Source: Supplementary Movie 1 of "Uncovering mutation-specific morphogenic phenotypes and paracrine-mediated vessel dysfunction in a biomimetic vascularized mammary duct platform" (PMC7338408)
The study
The authors build a microfluidic chip in which a perfused channel lined with human dermal microvascular endothelial cells runs through collagen I gel about 500 µm from a dead-ended duct of human mammary epithelial cells (MCF10A). They use it to study how breast cancer mutations in the duct affect the duct itself and the nearby vessel.

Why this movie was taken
It is a vessel barrier test. Fluorescent 70 kDa dextran (bright) is added to the vessel and filmed at the mid-vessel plane by spinning disk confocal microscopy with a 10X objective. The horizontal band is the vessel; the surrounding area is collagen gel. Three panels, named by the co-cultured duct: left, EV (empty vector control); middle, PI3Ka H1047R (constitutively active PI3Kα); right, ErbB2 amp (ErbB2 overexpression). Mutant ducts are 10% modified and 90% wild-type cells. The clock, apparently min:s, runs from 00:00 to 08:20, about 20 s per frame; the methods state 10 s intervals for 5 min. No scale bar is visible.

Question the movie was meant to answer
How does the dextran signal inside and outside the vessel behave over time in each of the three co-cultures?

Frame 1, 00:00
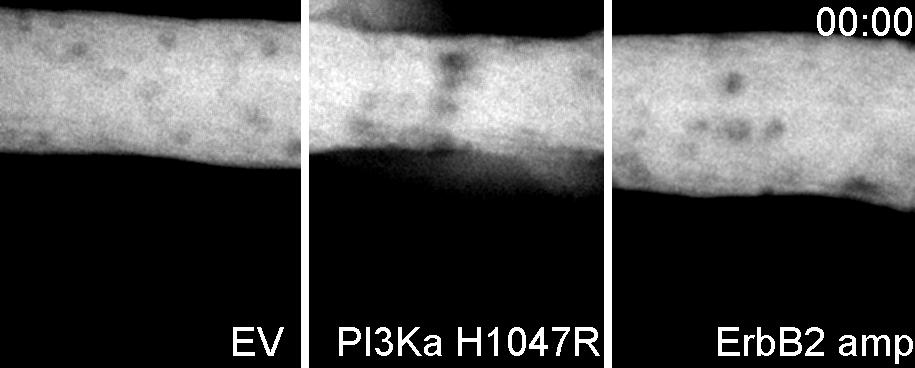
Each panel shows an engineered vessel, a tube of human dermal microvascular endothelial cells in collagen I, sharing its gel with a mammary epithelial duct about 500 µm away. In endothelium generally, VE-cadherin adherens junctions, supported by cortical actin and tight junctions, seal the gaps between cells. Water and small solutes pass, but a 70 kDa dextran, about the size of albumin, crosses slowly unless junctions open. Collagen gel hinders solutes of this size only slightly (PMC3842966), so the endothelium is the main barrier, and dextran in the gel reports where and how fast it fails. The test is whether signals from a duct with 10% mutant cells loosen that barrier.

At clock zero dextran already fills all three lumens. The EV and ErbB2 vessels hold it, with a sharp drop to dark gel at the wall. The PI3Kα H1047R vessel is already leaking on both sides. Below it, a faint cloud is brightest at one stretch of wall and fades outward. Above it, a stronger cloud approaches lumen brightness at one end and fades along the wall rather than away from it, so tracer there is probably spreading sideways from a breach near or beyond the edge of view. Neighbouring gel stays dark. This suggests focal gaps, probably opened junctions or missing cells, rather than uniformly raised permeability. Some dextran therefore escaped before recording began. Dark spots within the lumens are probably cells or cell bodies excluding tracer. One frame cannot give a leak rate.

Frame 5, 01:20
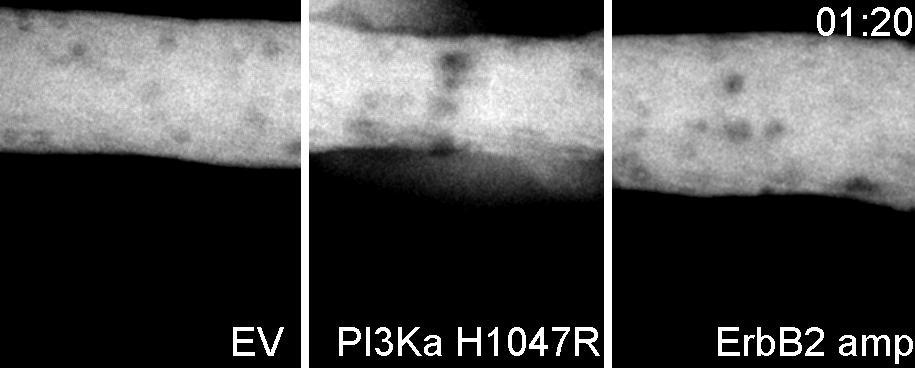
The endothelium beside the PI3Kα H1047R duct keeps leaking, so the escape seen at time zero was not a finished event. Over 80 s the dextran cloud below this vessel pushes deeper into the collagen, by roughly a tenth of the vessel's width, and spreads along the wall into gel that was nearly dark. The cloud above moves faster: its edge travels along the wall by about a fifth of a vessel width and the gel behind it brightens. Both advances are gradual, with no sudden burst, as expected if gaps already open feed tracer that then diffuses through the gel; slow pressure-driven flow could add to it. Gel beside part of the lower wall stays much darker than the rest of the cloud, so tracer there probably arrived sideways from a neighbouring gap, which supports focal leakage.

The lumen stays bright, so the vessel remains a supply of dextran despite the loss. The EV and ErbB2 endothelia show no detectable escape. The dark spots hold position in all three vessels, which fits attached cells rather than drifting ones.

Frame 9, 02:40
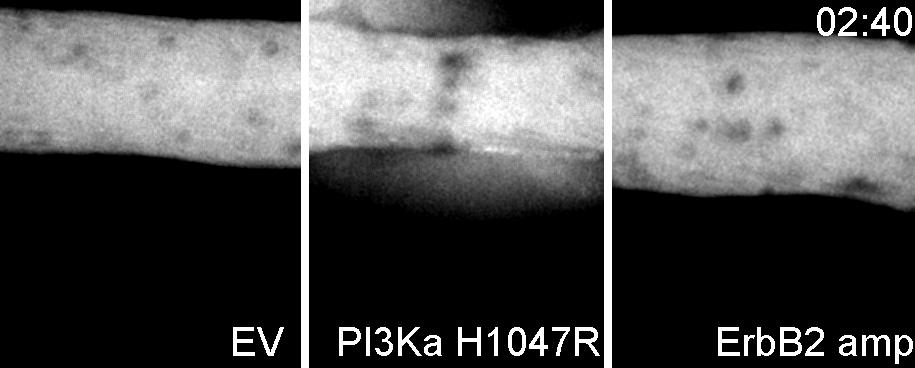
The endothelium beside the PI3Kα H1047R duct now shows a further leak site. On the upper wall, beside gel that was dark until now, a small separate dome of dextran becomes visible by about 02:00 and grows against the wall, while the gel between it and the older upper cloud is still dark. Tracer must therefore be crossing here, or just out of plane, rather than arriving along the wall. Either junctions loosened during the recording or a slower leak has only now become bright enough to show. The older upper cloud moves along the wall by about a quarter of a vessel width, and the cloud below advances by roughly an eighth while its shape smooths out, fitting continued supply plus diffusion in the gel.

A thin streak also emerges on the lower wall, beside the dark, probably cell-filled spot. It slightly outshines the lumen margin next to it but not the centre of the lumen, so tracer need not be concentrated there. Dextran filling a narrow space between endothelium and gel would suffice; binding or uptake is also possible.

The EV and ErbB2 endothelia still show no detectable leak, about as much as this display can resolve; slow permeation could go unseen.

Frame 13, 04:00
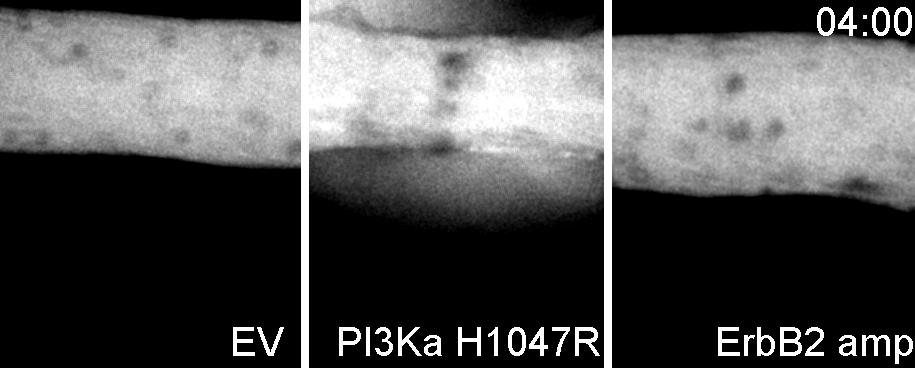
The endothelium beside the PI3Kα H1047R duct has not resealed, and it is feeding dextran into the collagen from more of its wall. The newer plume on the upper side deepens, staying brightest at the wall, as expected of tracer crossing there. The older upper cloud advances along the wall by about a fifth of a vessel width, and the two meet by about 04:00. The cloud below deepens by a little more than a tenth, slightly less than in the previous interval, with a smooth, rounded front. Diffusion from a lasting source predicts such slowing, but outward fluid flow could contribute, and the visible edge is too dependent on display contrast to settle this.

The wall streak lengthens and brightens on average, though its brightest points flicker. The lumen brightens too, with a small step at 04:00, but the dark cell shadows inside it brighten by about as much as their surroundings. That looks like light added from escaped dextran above and below the plane more than a richer lumen.

The EV and ErbB2 endothelia still confine dextran, with sharp walls and dark gel after four minutes.

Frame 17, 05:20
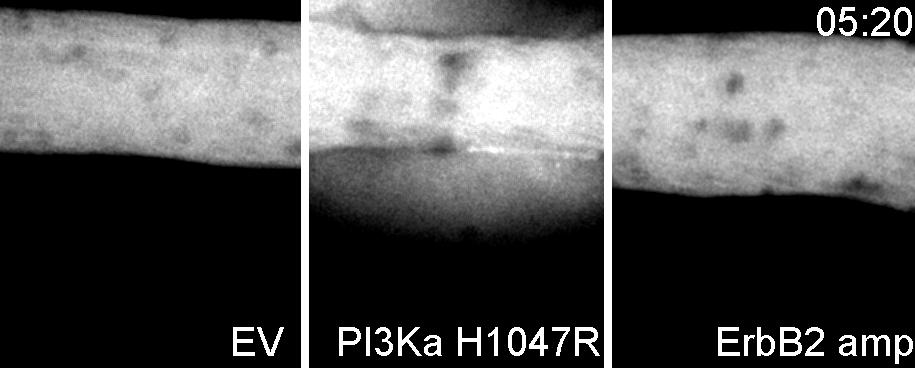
The endothelium beside the PI3Kα H1047R duct still supplies dextran to the collagen, with no sign of resealing. On the upper side the merged clouds now border the whole visible wall, brightest against it where gel was dark three minutes earlier, so that newer leak continues. The lower cloud's front advances by a little under a tenth of a vessel width, while gel already behind it brightens, including the darker stretch along the wall. Filling behind a slow front fits diffusion from gaps that stay open; added outward fluid flow remains possible but is not needed to explain this interval.

As the lower front moves on, it outlines a small dark notch that stays in place. Something there probably excludes tracer, such as a cell or a local gel irregularity, but its identity is unknown.

The wall streak keeps brightening, and its brightest points now match the lumen's centre. Retained tracer or a narrow dextran-filled space along the wall remains plausible, with focus changes varying its brightness.

The EV and ErbB2 endothelia keep their sharp boundary with dark gel, so their barriers show no delayed failure.

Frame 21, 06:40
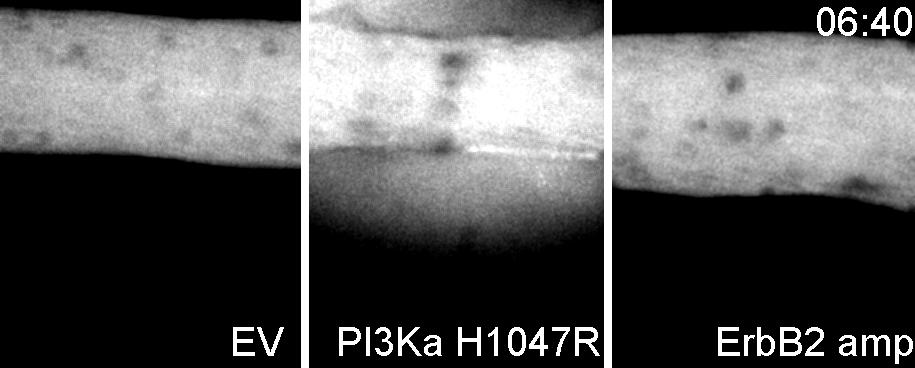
The endothelium beside the PI3Kα H1047R duct still leaks at much the same slow pace, more than six minutes in. The lower dextran front moves outward by a little under a tenth of a vessel width and gel midway behind it brightens by about a third. Above the vessel, displayed brightness in the last-reached gel roughly doubles, still highest at the wall, so the newer upper leak stays open. No further site appears. The lumen remains bright, although much of it is too saturated on this display to show whether its concentration is changing.

The dark notch at the lower front stays in place as tracer passes on both sides. This strengthens the idea of a fixed obstacle, perhaps a cell or dense collagen, rather than an irregular front.

The wall streak is now more continuous and stays thin instead of feeding a visible plume. That favours dextran held at the wall, by binding, uptake or a narrow pocket, though focus could still contribute. A few specks in the nearby gel may be tracer caught on cell debris or matrix.

The EV and ErbB2 endothelia still confine dextran, with no visible leakage.

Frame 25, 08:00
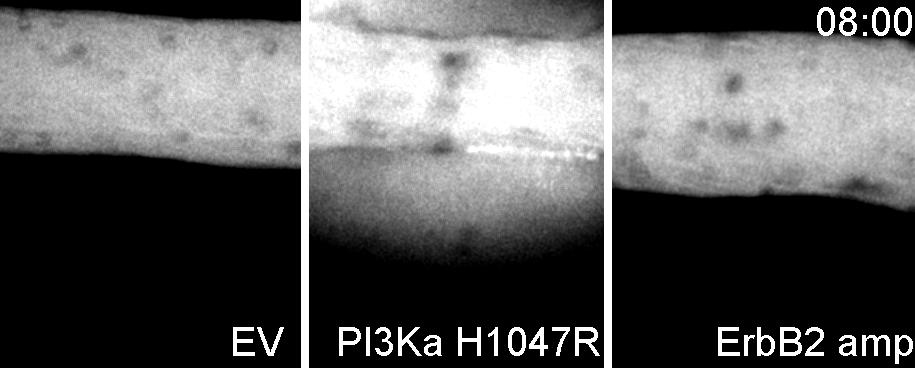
The endothelium beside the PI3Kα H1047R duct stays open to the end of this interval, so no repair is visible over eight minutes. The lower dextran front moves out by about another tenth of a vessel width, gel midway behind it brightens by about a fifth, and the last-reached gel above the vessel brightens by nearly half. The lower front has now passed the dark notch, leaving it as a dim spot inside the cloud, as expected of a fixed obstacle that partly excludes tracer. The wall streak and nearby specks persist without growing into a plume, still favouring retained dextran over a new breach there.

The EV and ErbB2 endothelia remain sealed at this sensitivity. In other perfused microvessels the inflammatory cytokines TNFα and IL-1β raise permeability to dextran (PMC5741747); the PI3Kα mutant duct may send comparable signals, but the movie cannot identify them. With one vessel per condition, it also cannot exclude a local defect unrelated to the mutation. The brighter, partly saturated PI3Kα lumen makes quantitative comparison between panels unsafe.

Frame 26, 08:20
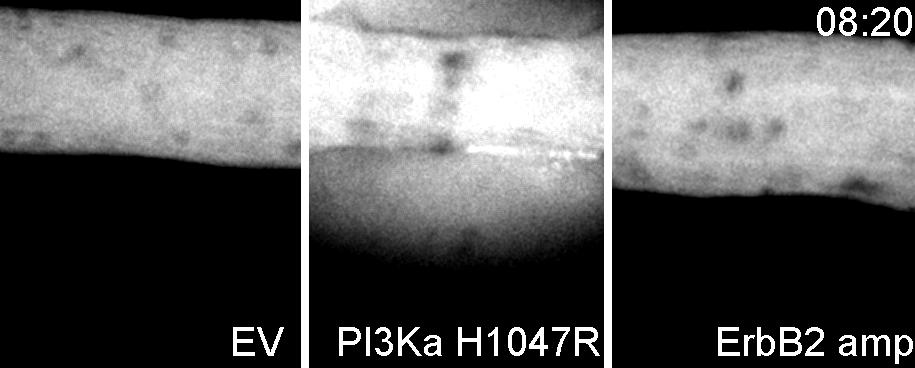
The endothelium beside the PI3Kα H1047R duct is still leaking when the recording ends. In these last 20 s the front below the vessel advances by about 2% of the vessel's width, close to its pace over the previous few minutes, and the gel on both sides brightens slightly, as expected of slow spread from gaps that stay open. A short part of the wall streak dims while the streak as a whole does not, a small fluctuation that says little about new leakage.

The EV and ErbB2 endothelia keep dextran inside the lumen, with no detectable signal in the gel.

Across the movie, then, only the PI3Kα co-culture's vessel fails as a barrier. It leaks on both sides from the first frame, so junctions there were probably loosened, or cells lost, before imaging. A further site on the upper wall shows itself only from about 02:00, so failure either kept spreading along the endothelium or included slower leaks that took time to show. That ErbB2's vessel holds suggests the effect is not common to every oncogenic change in the duct, though one vessel each cannot prove it.

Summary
Each endothelial tube should hold 70 kDa dextran in its lumen because cell-cell junctions seal the wall; the surrounding collagen is a weaker obstacle. The EV and ErbB2 vessels do this from 00:00 to 08:20, keeping a sharp edge against dark gel. The endothelium beside the PI3Kα H1047R duct does not. Dextran already lies outside it on both sides at 00:00, so its barrier failed before recording. The cloud below smooths by 02:40 and deepens; its visible front advances by roughly 0.6 of that vessel's width by 08:20, while the gel behind it brightens strongly. The cloud above spreads farther, along the wall. From about 02:00 a separate plume appears on a stretch of upper wall that had bordered dark gel; the two meet by about 04:00, and dextran borders the whole visible upper wall by 05:20. Gaps that stay open, followed by diffusion in the gel, probably explain this; outward fluid flow may contribute. A streak on the lower wall, evident by 02:40, brightens overall to the end. The leaky vessel's lumen also brightens, but probably in part from escaped dextran above and below the plane. No resealing is visible.

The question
In the EV and ErbB2 co-cultures, dextran stays in the lumen at near-constant brightness, with no detectable gel signal in any frame. In the PI3Kα H1047R co-culture, dextran is outside from 00:00 and the extravascular signal expands and brightens on both sides through 02:40, 05:20, 06:40 and 08:20, with a further leak site from about 02:00, while the lumen also brightens and becomes largely saturated. The movie answers the descriptive question clearly. It answers only partly how permeability differs: saturation and unknown display scaling prevent calculation, the control gel is shown as pure black so slow leakage could be hidden, and the start of the first leaks was missed. One vessel per condition cannot establish that the mutation caused it.

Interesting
First, escape is patchy, and a new upper plume emerges at 02:00 with dark gel between it and the older cloud. This suggests focal junction gaps or lost cells, perhaps still spreading, rather than uniform loosening. Confidence is moderate, because out-of-plane leaks also feed this view and a slow leak would show late. Staining VE-cadherin, actin and nuclei in the same vessel, in three dimensions, after filming tracer entry from its first second, would test it.

Second, the wall streak slightly outshines the lumen margin at 02:40, matches the lumen's centre at its brightest points by 05:20, and persists without its own plume. Dextran may fill a narrow space under lifted endothelium, or be bound or internalised there. Confidence is low, since focus could contribute and late values saturate. Washing out the tracer and blocking endocytosis would separate these.

Third, if the panels share a scale, the PI3Kα vessel is narrower, about four-fifths the width of EV's and under three-quarters of ErbB2's. Endothelial contraction could both narrow the tube and pull junctions apart, but EV and ErbB2 also differ, so casting variation or an off-centre plane is possible. Confidence is low. Diameters before and after co-culture in many vessels, with and without Rho-kinase inhibition, would test it.

